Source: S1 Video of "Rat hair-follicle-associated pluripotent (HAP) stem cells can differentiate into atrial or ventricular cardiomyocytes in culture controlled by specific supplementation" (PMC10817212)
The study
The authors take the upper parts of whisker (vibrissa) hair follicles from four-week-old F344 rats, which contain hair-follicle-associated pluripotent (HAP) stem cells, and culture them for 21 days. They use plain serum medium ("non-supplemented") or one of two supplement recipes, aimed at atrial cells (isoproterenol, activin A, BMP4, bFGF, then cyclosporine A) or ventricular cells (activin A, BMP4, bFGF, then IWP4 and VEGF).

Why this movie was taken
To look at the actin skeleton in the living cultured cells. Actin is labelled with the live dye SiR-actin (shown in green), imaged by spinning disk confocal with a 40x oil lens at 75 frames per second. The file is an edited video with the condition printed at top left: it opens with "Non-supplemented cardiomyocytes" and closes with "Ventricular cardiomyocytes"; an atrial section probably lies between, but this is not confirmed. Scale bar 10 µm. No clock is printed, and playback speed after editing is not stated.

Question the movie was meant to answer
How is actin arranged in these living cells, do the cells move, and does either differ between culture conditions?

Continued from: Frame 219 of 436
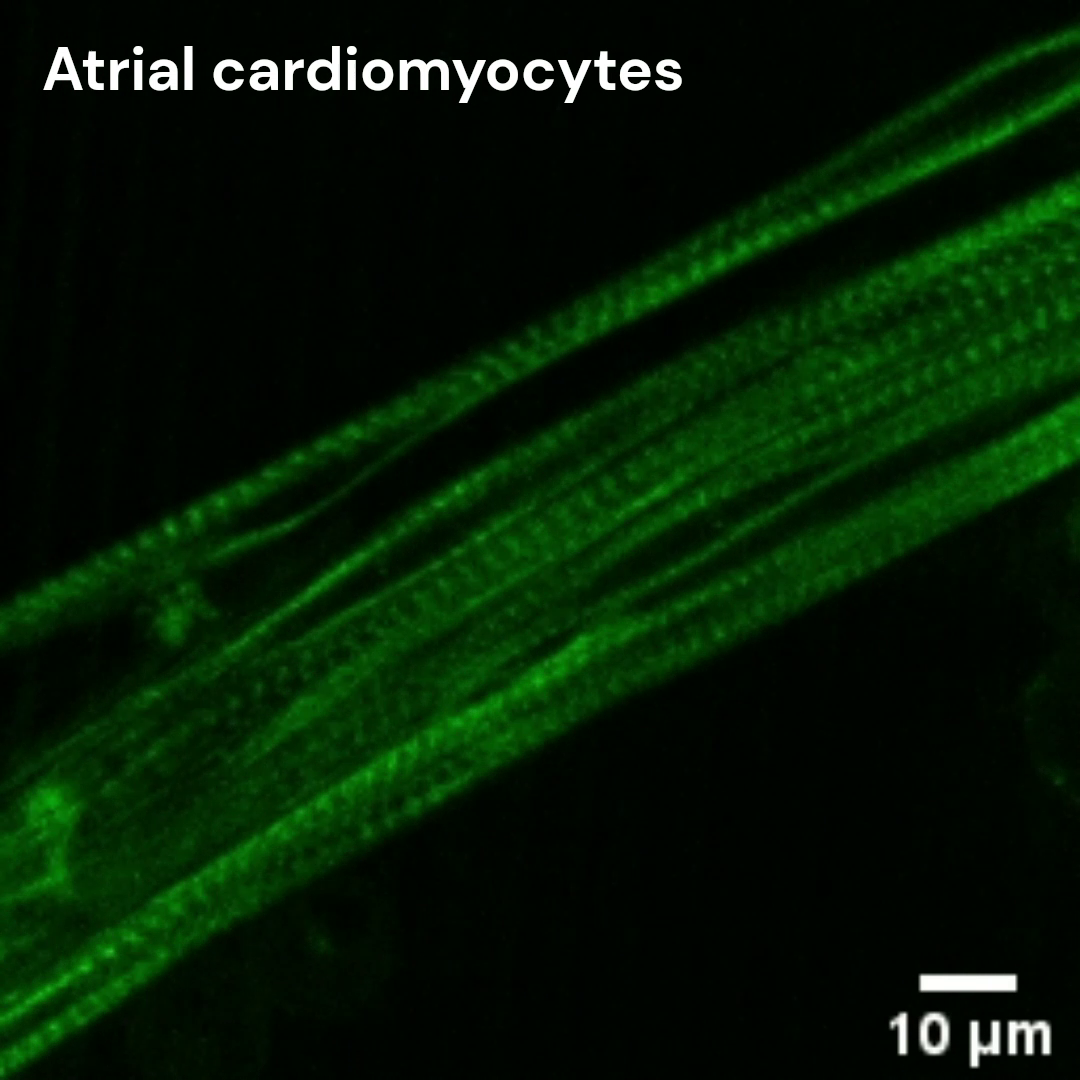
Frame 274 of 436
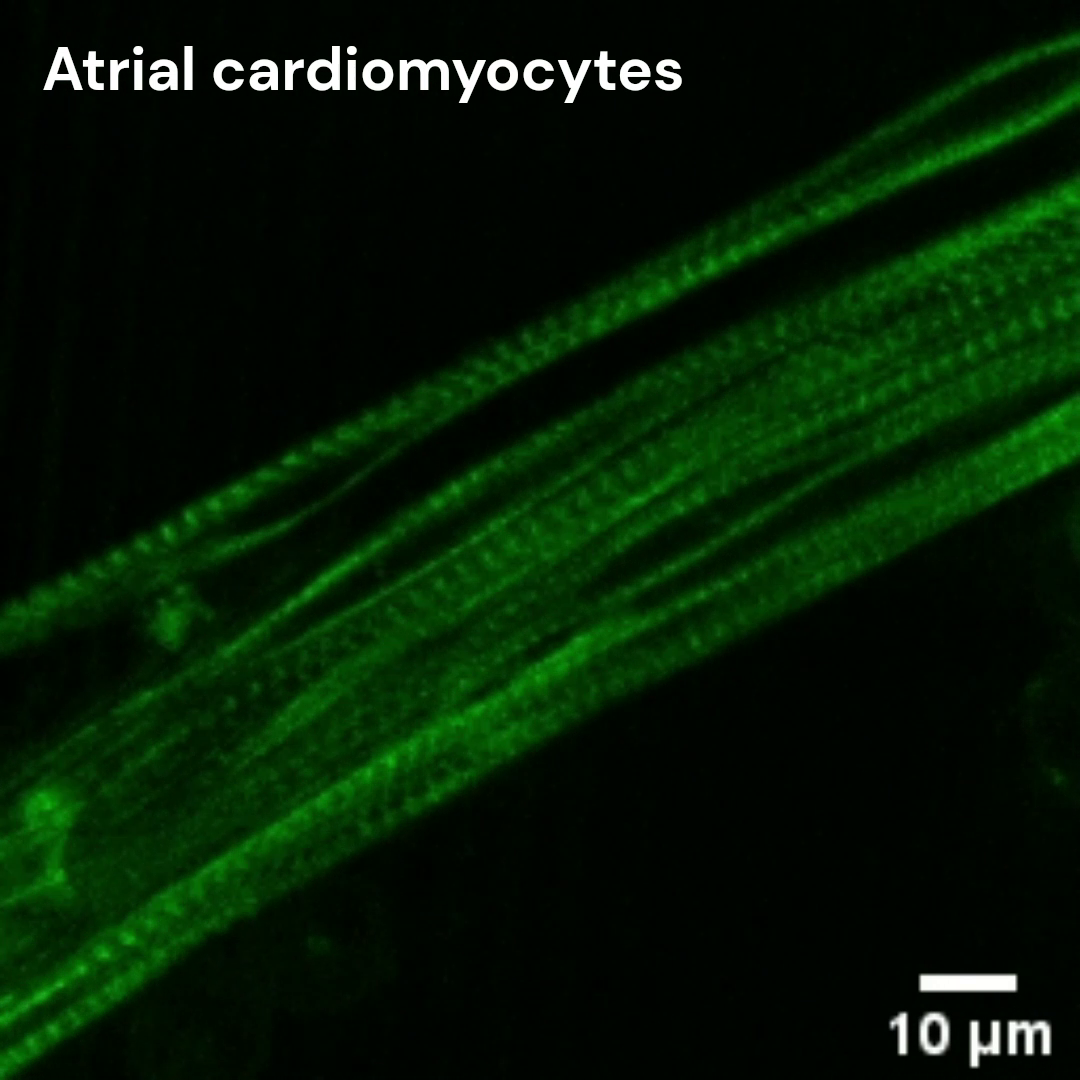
The atrial-factor cells keep both contractions going, and the two add when they coincide. At frame 229 the broad bundle pulls alone, and the shared pull arrives on top of it within a few frames: its clump reaches 3 µm and the clump beside the narrow strand 1.9 µm at frame 233, close to the sum of the separate kinds. When they fall apart they stay distinct. A shared pull from frame 249 moves both clumps about 1.5 µm, then from 256 the broad bundle pulls again, 2 µm against 0.5 µm. A last shared pull starts at 267, and by 274 everything is back at rest.

Shared pulls now come 18-19 frames apart, so that pacemaker has slowed from 14-15. The bundle-only pulls come about 27 frames apart and keep their own timing. Two sources drifting in and out of step argues against one signal spreading through all these cells, though tissue linking them still passes on some force, as the 0.5 µm tug shows.

The oblique bands stay sharp when the broad bundle pulls alone and fade in shared pulls, so the two probably tilt or thicken it differently. The narrow strand remains banded and unshortened. Faint specks away from the cells hardly move. Cardiac versus skeletal identity remains open.

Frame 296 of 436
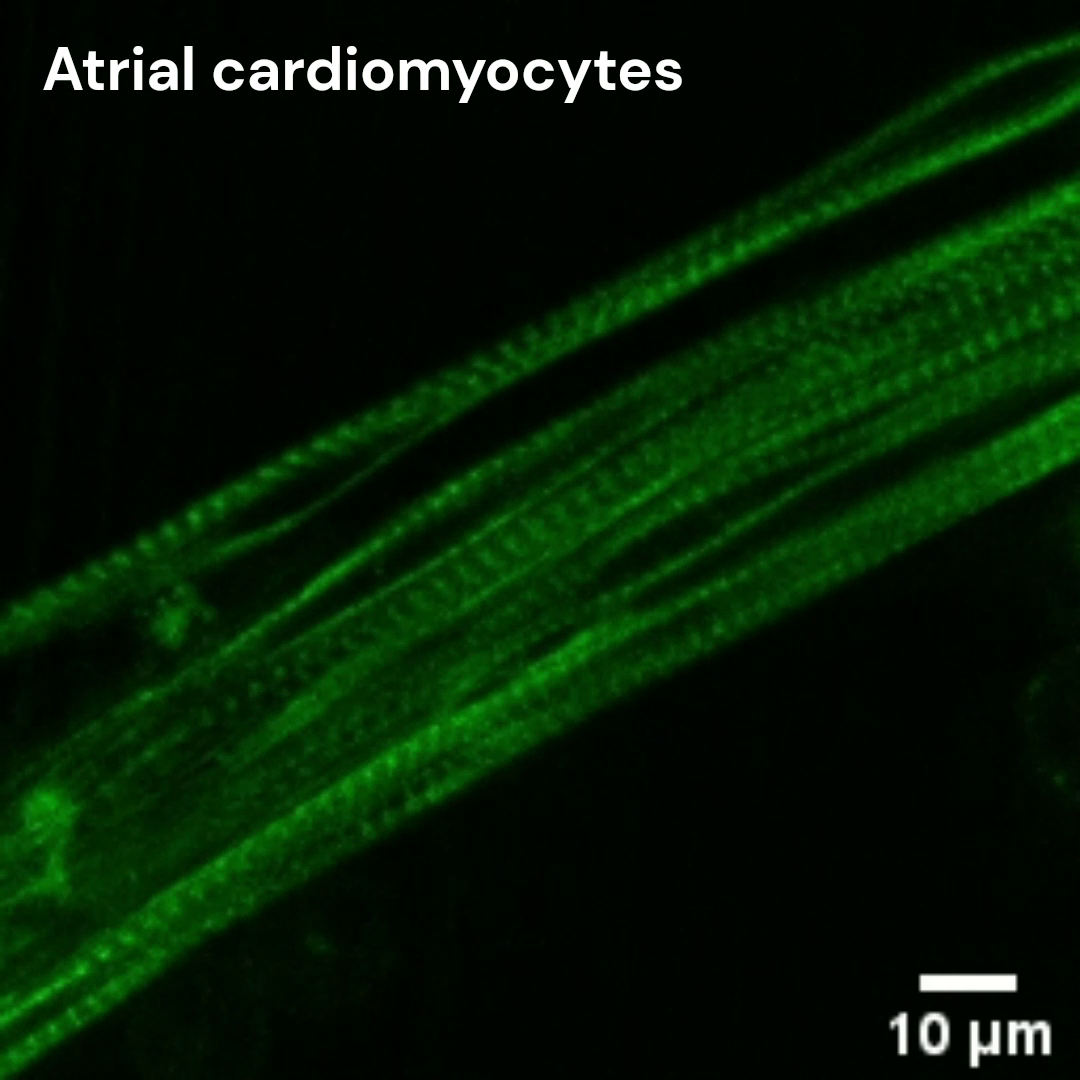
The atrial-factor cells rest, make one large contraction and recover. From frame 275 to 282 nothing moves. The broad bundle then pulls first: at frame 284 its clump has gone 1.5 µm while the clump beside the narrow strand has moved 0.5 µm, the proportions of a bundle-only pull. By frames 286-287 the shared pull has joined in, and the clumps reach 3 and 2 µm. Both are nearly back by 289 and stay at rest from about 292. This is again the sum of two contractions in near coincidence, not a stronger beat of one source.

The shared pull comes roughly 18 frames after the last one and the bundle-only pull 28 after its own, so each keeps the pace it had before. Rise in two to three frames and recovery in about the same time fit myosin activation followed by relaxation and elastic recoil, and the full return to the resting position excludes crawling.

The narrow strand's sarcomeres persist with spacing unchanged within error, so its visible part is again carried. A rhythm is now plain for the group, but without a clock it has no rate, and regular beating alone does not separate heart cells from spontaneously active myotubes.

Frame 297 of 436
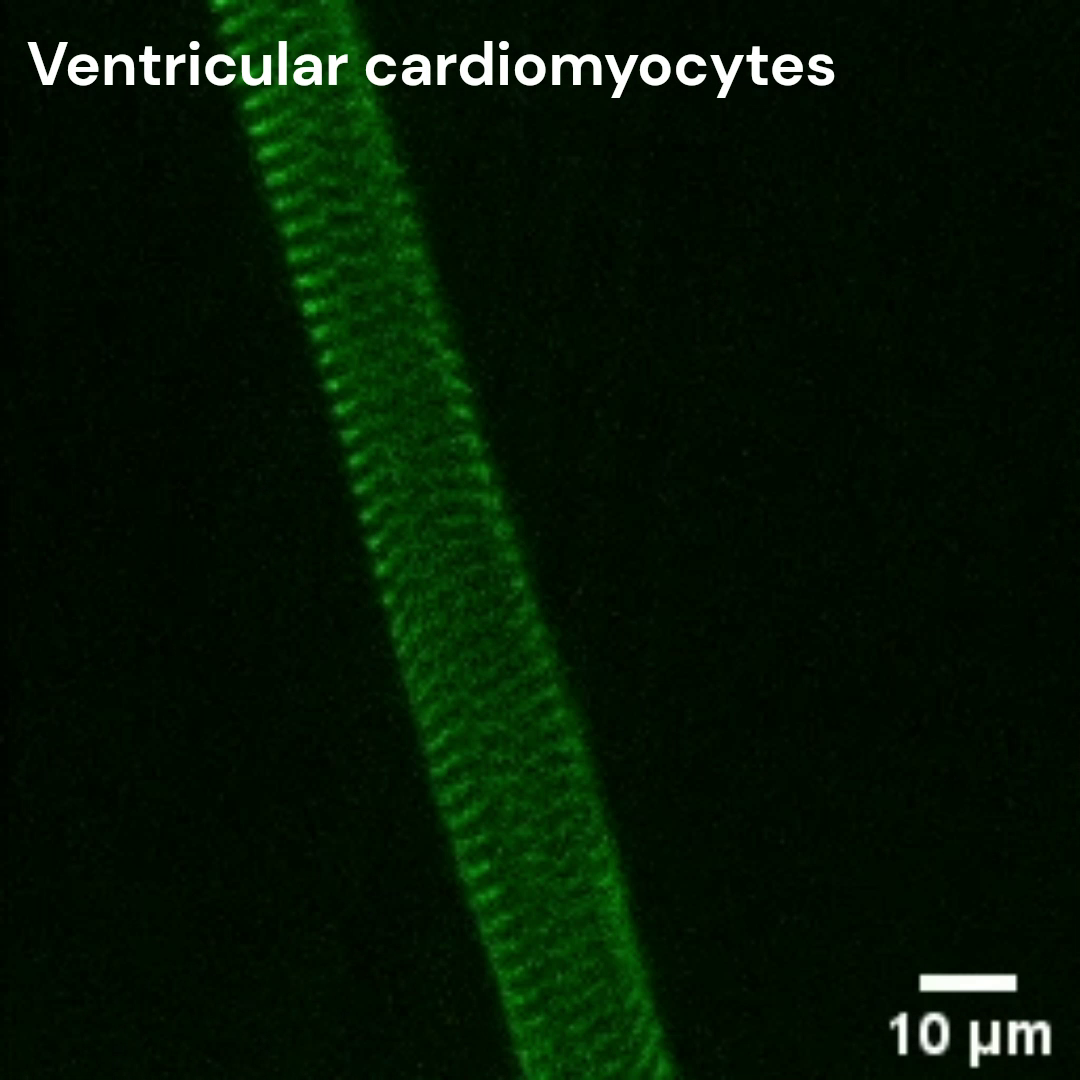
These are different cells again, now cultured with the ventricular factors, so this is another cut between conditions and not an atrial bundle remodelling. One long strand, roughly 13 µm wide, holds sarcomeres along nearly all its visible length: cross-bands repeat about every 2.5-3 µm, sharpest at the margins and fainter across the interior. Bands reaching across the width suggest neighbouring myofibrils are aligned at their Z-discs, so their shortening could add into one axial pull. The smooth lengthwise cables of the atrial bundle are not evident. The dim core may hold fewer myofibrils, or lie outside the sharpest optical layer.

This fits activin A, BMP4, bFGF, then IWP4 and VEGF supporting sarcomere assembly, but one strand cannot rank the recipes. It runs over 110 µm without a visible end, branch or intercalated disc, so a skeletal myotube remains as plausible as a ventricular cardiomyocyte. Whether it beats cannot be judged yet.

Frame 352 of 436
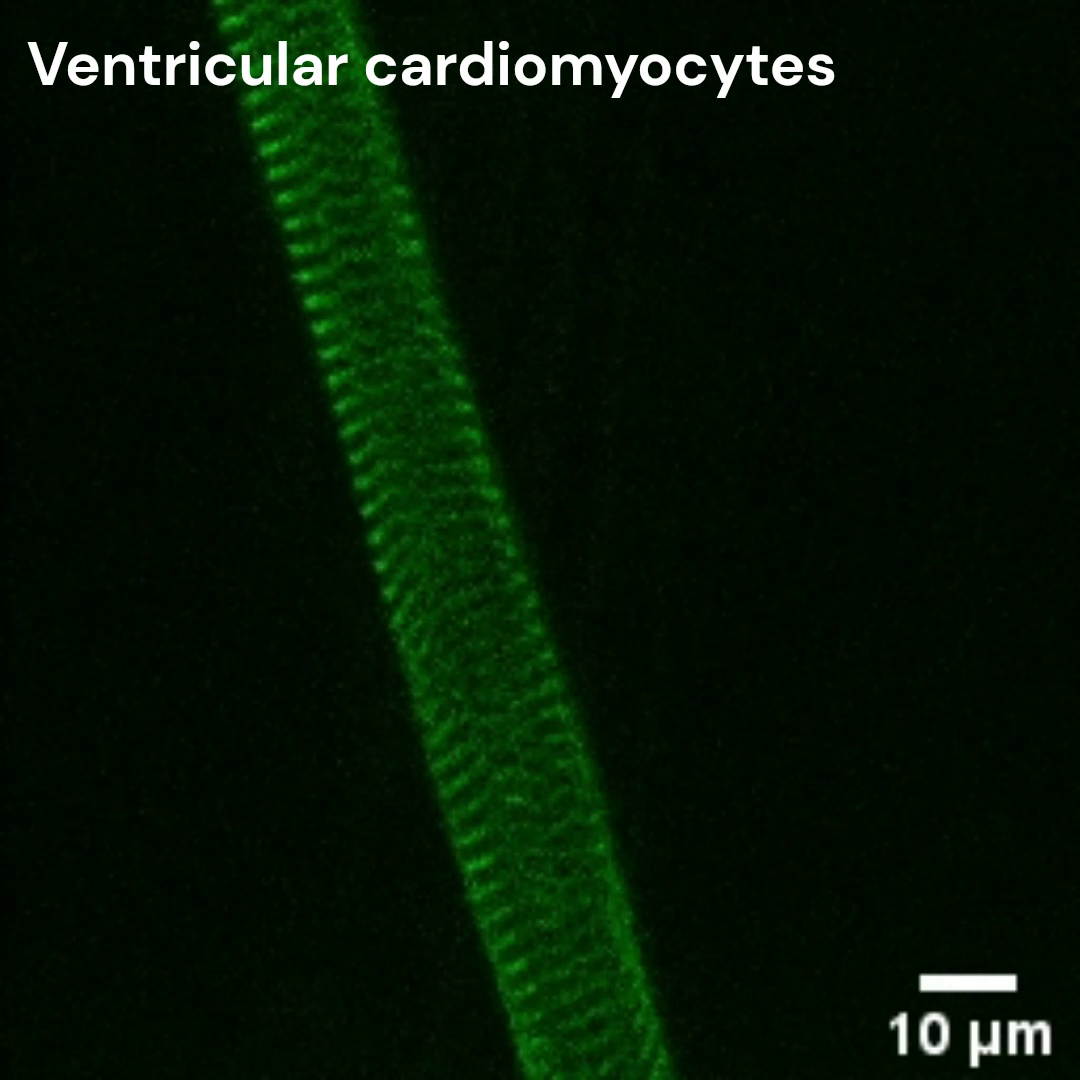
The ventricular-factor strand contracts once, and its own sarcomeres visibly shorten. It lies still until frame 341. Within the next two frames the whole visible length swings sideways by 1.3-1.5 µm, and its band spacing starts to fall. By frames 346-347 sarcomeres along the upper near margin have gone from 2.8 to 2.6 µm, about 8%, and the opposite margin and interior shorten too. The upper strand also thickens by about 0.6 µm, as a cell of constant volume should when it shortens. Tilt cannot mimic this: foreshortening of 8% needs over 20 degrees, which would carry the strand far out of the optical section. This is therefore active contraction here, not only a tug from elsewhere. Stem-cell-derived cardiomyocytes shorten by 9-10% (PMC6485312).

Relaxation is uneven. The lower half lets go first: at frame 348 its sarcomeres are back to 2.9 µm and it is slightly thinned, while the upper ones are still short, so the relaxed part is probably being stretched by the part still pulling. By frame 352 all is back in place.

The lower half's bands blur only around the fast onset and return during the pull, so Z-discs stay assembled. One event sets no rhythm, and a skeletal twitch would also shorten sarcomeres.

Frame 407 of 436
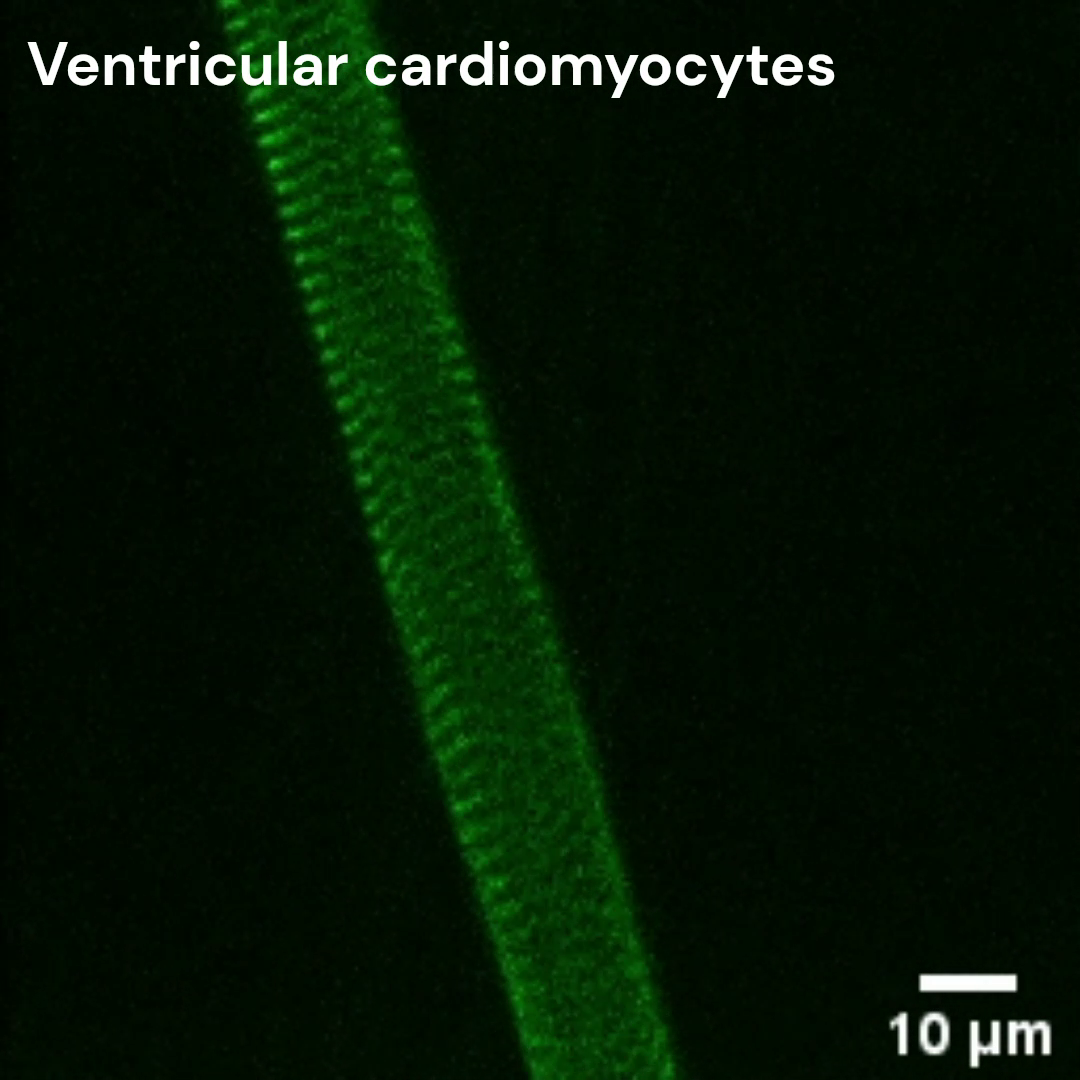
The ventricular-factor strand contracts again from frame 360, and a third contraction is already relaxing when the interval ends. The second follows the first by only 18 frames. It swings the strand sideways by 1.5-1.8 µm, and the upper sarcomeres shorten from 2.8 to 2.6 µm, the same 8%, thickening the strand as before. The third begins near frame 402, after about 42 frames, and reaches the same shortening. Uneven gaps with near-equal amplitude suggest an all-or-none trigger firing irregularly, such as an action potential, and not graded force.

The order of relaxation also repeats. At frame 366 the lower half's sarcomeres are at 2.9 µm, slightly beyond their rest length, while the upper ones are still at 2.6 µm; those return by 367. Frame 407 catches the same moment, with the upper strand still short and the lower half already long. Sarcomeres at this lower end therefore consistently release first, probably because calcium is cleared sooner or the shortening there is weaker, and the rest then stretch them.

The bands blur in the lower half at onset and come back, so existing sarcomeres are moving. Between contractions the strand lies still with spacing unchanged. Irregular timing fits a twitching myotube or a poorly paced cardiomyocyte.

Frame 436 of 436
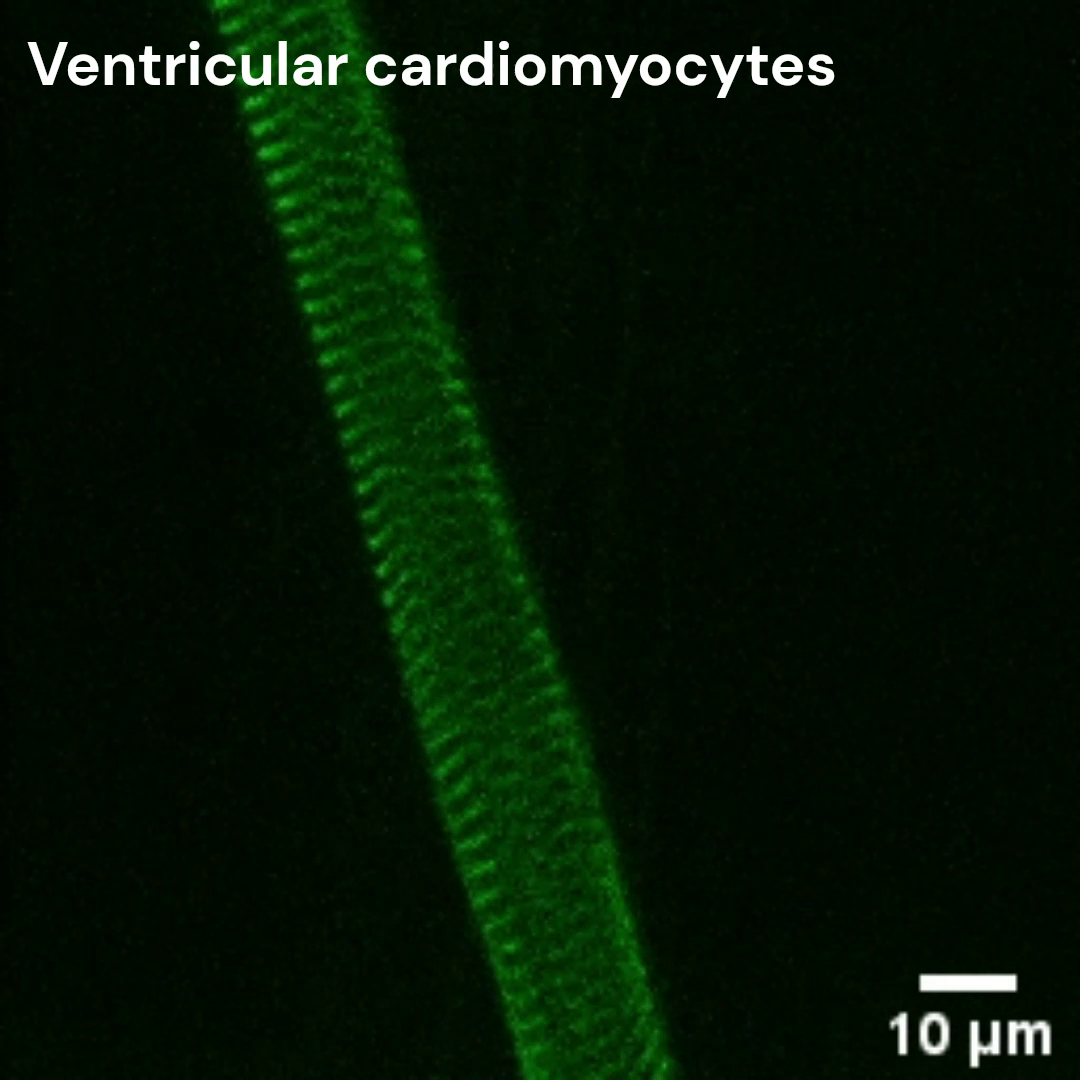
The ventricular-factor strand finishes relaxing and then rests. At frame 408 it still lies about half a micrometre to the side; by 409 its upper sarcomeres have lengthened from 2.6 to their resting 2.8 µm, and it drifts home by about frame 416. The sarcomeres recover length sooner than the strand recovers position, so the last part of the return is probably passive recoil of the strand and its attachments. It then stays within about 0.2 µm of rest to the end, with spacing constant and bands arcing across the interior and both margins. That pause of 20 frames or more, unlike the 18-frame gap between the first two contractions, confirms irregular firing.

Across the movie, cells in all three conditions move recurrently, but not alike. Serum alone gives a regular axial tug on a cell with smooth cables; the atrial-factor group beats with two separate timings; the ventricular-factor strand fires irregularly and is the clearest case of sarcomeres shortening. One field each cannot show that the factors caused these differences, nor separate cardiac cells from twitching myotubes; calcium recordings and lineage markers could.

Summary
SiR-actin shows these follicle-derived cells pulled repeatedly around actin that keeps its arrangement. In striated muscle, calcium lets myosin pull on thin filaments anchored at Z-discs, and relaxation and elastic recoil restore length.

In serum alone (frames 1-148), one cell with smooth lengthwise cables slides 0.7-1 µm along its axis every 8-14 frames. Its hazier neighbour moves little more than the nearby specks.

With atrial factors (149-296), banded strands run beside smooth cables. Shared pulls move the whole group every 11-19 frames; other pulls involve only the broad bundle, about every 20-28 frames. They add when they coincide, moving one clump 3 µm.

With ventricular factors (297-436), one banded strand contracts from frames 342, 360 and 402. It swings 1.3-1.8 µm sideways, upper-margin sarcomeres shorten from 2.8 to 2.6 µm, and it recovers.

Playback speed is unknown, so real durations and beat rates are too.

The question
The movie answers most of this for these fields. Cross-bands are clear with supplements (frames 149 and 297). The serum cell's cables look smooth even when its rest phases are pooled, although other depths were not seen. Cells move in all three conditions: a regular tug in serum, two separate timings with atrial factors, and irregular contraction with ventricular factors. Sarcomere shortening of about 8% shows that the ventricular-factor strand contracts itself. In the atrial field the broad bundle shortens, while the narrow strand's visible part keeps its spacing and is carried. The serum cell may be carried too.

Whether the media cause these differences is not settled, with one field each. In the companion wide-field movie, the ventricular culture moves at regular intervals, so irregular firing may be local. Atrial, ventricular or even cardiac identity remains unproven.

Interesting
1. The ventricular-factor strand may be a skeletal myotube. It exceeds 110 µm without a visible branch or intercalated disc, fires irregularly with near-equal amplitude, and rests at 2.7-3.0 µm per sarcomere, against about 1.84-1.91 µm in neonatal and adult cardiomyocytes (PMC7216082). Rat whisker pads have large intrinsic muscles (PMC11996717), a possible source of myogenic cells. Stretch could also lengthen sarcomeres. Geometry is clear, identity uncertain. Test: stain for myogenin, cardiac troponin T, connexin 43 and nuclei, and trace lineage.

2. Two timings in one atrial-factor group suggest poorly coupled pacemakers linked mechanically. Confidence is good for the timing, low for the cause: cardiomyocytes lacking gap junctions or independent myotubes would both do this. Test: image calcium in both strands, stain connexins, and cut one strand by laser.

3. In the ventricular-factor strand the lower half relaxes first each time, and its sarcomeres slightly overshoot rest length while the upper half is still short. Faster calcium removal or weaker sarcomeres there would explain it. Confidence in the order is high. Test: image calcium and band spacing together along one strand, with and without blocking the calcium pump.

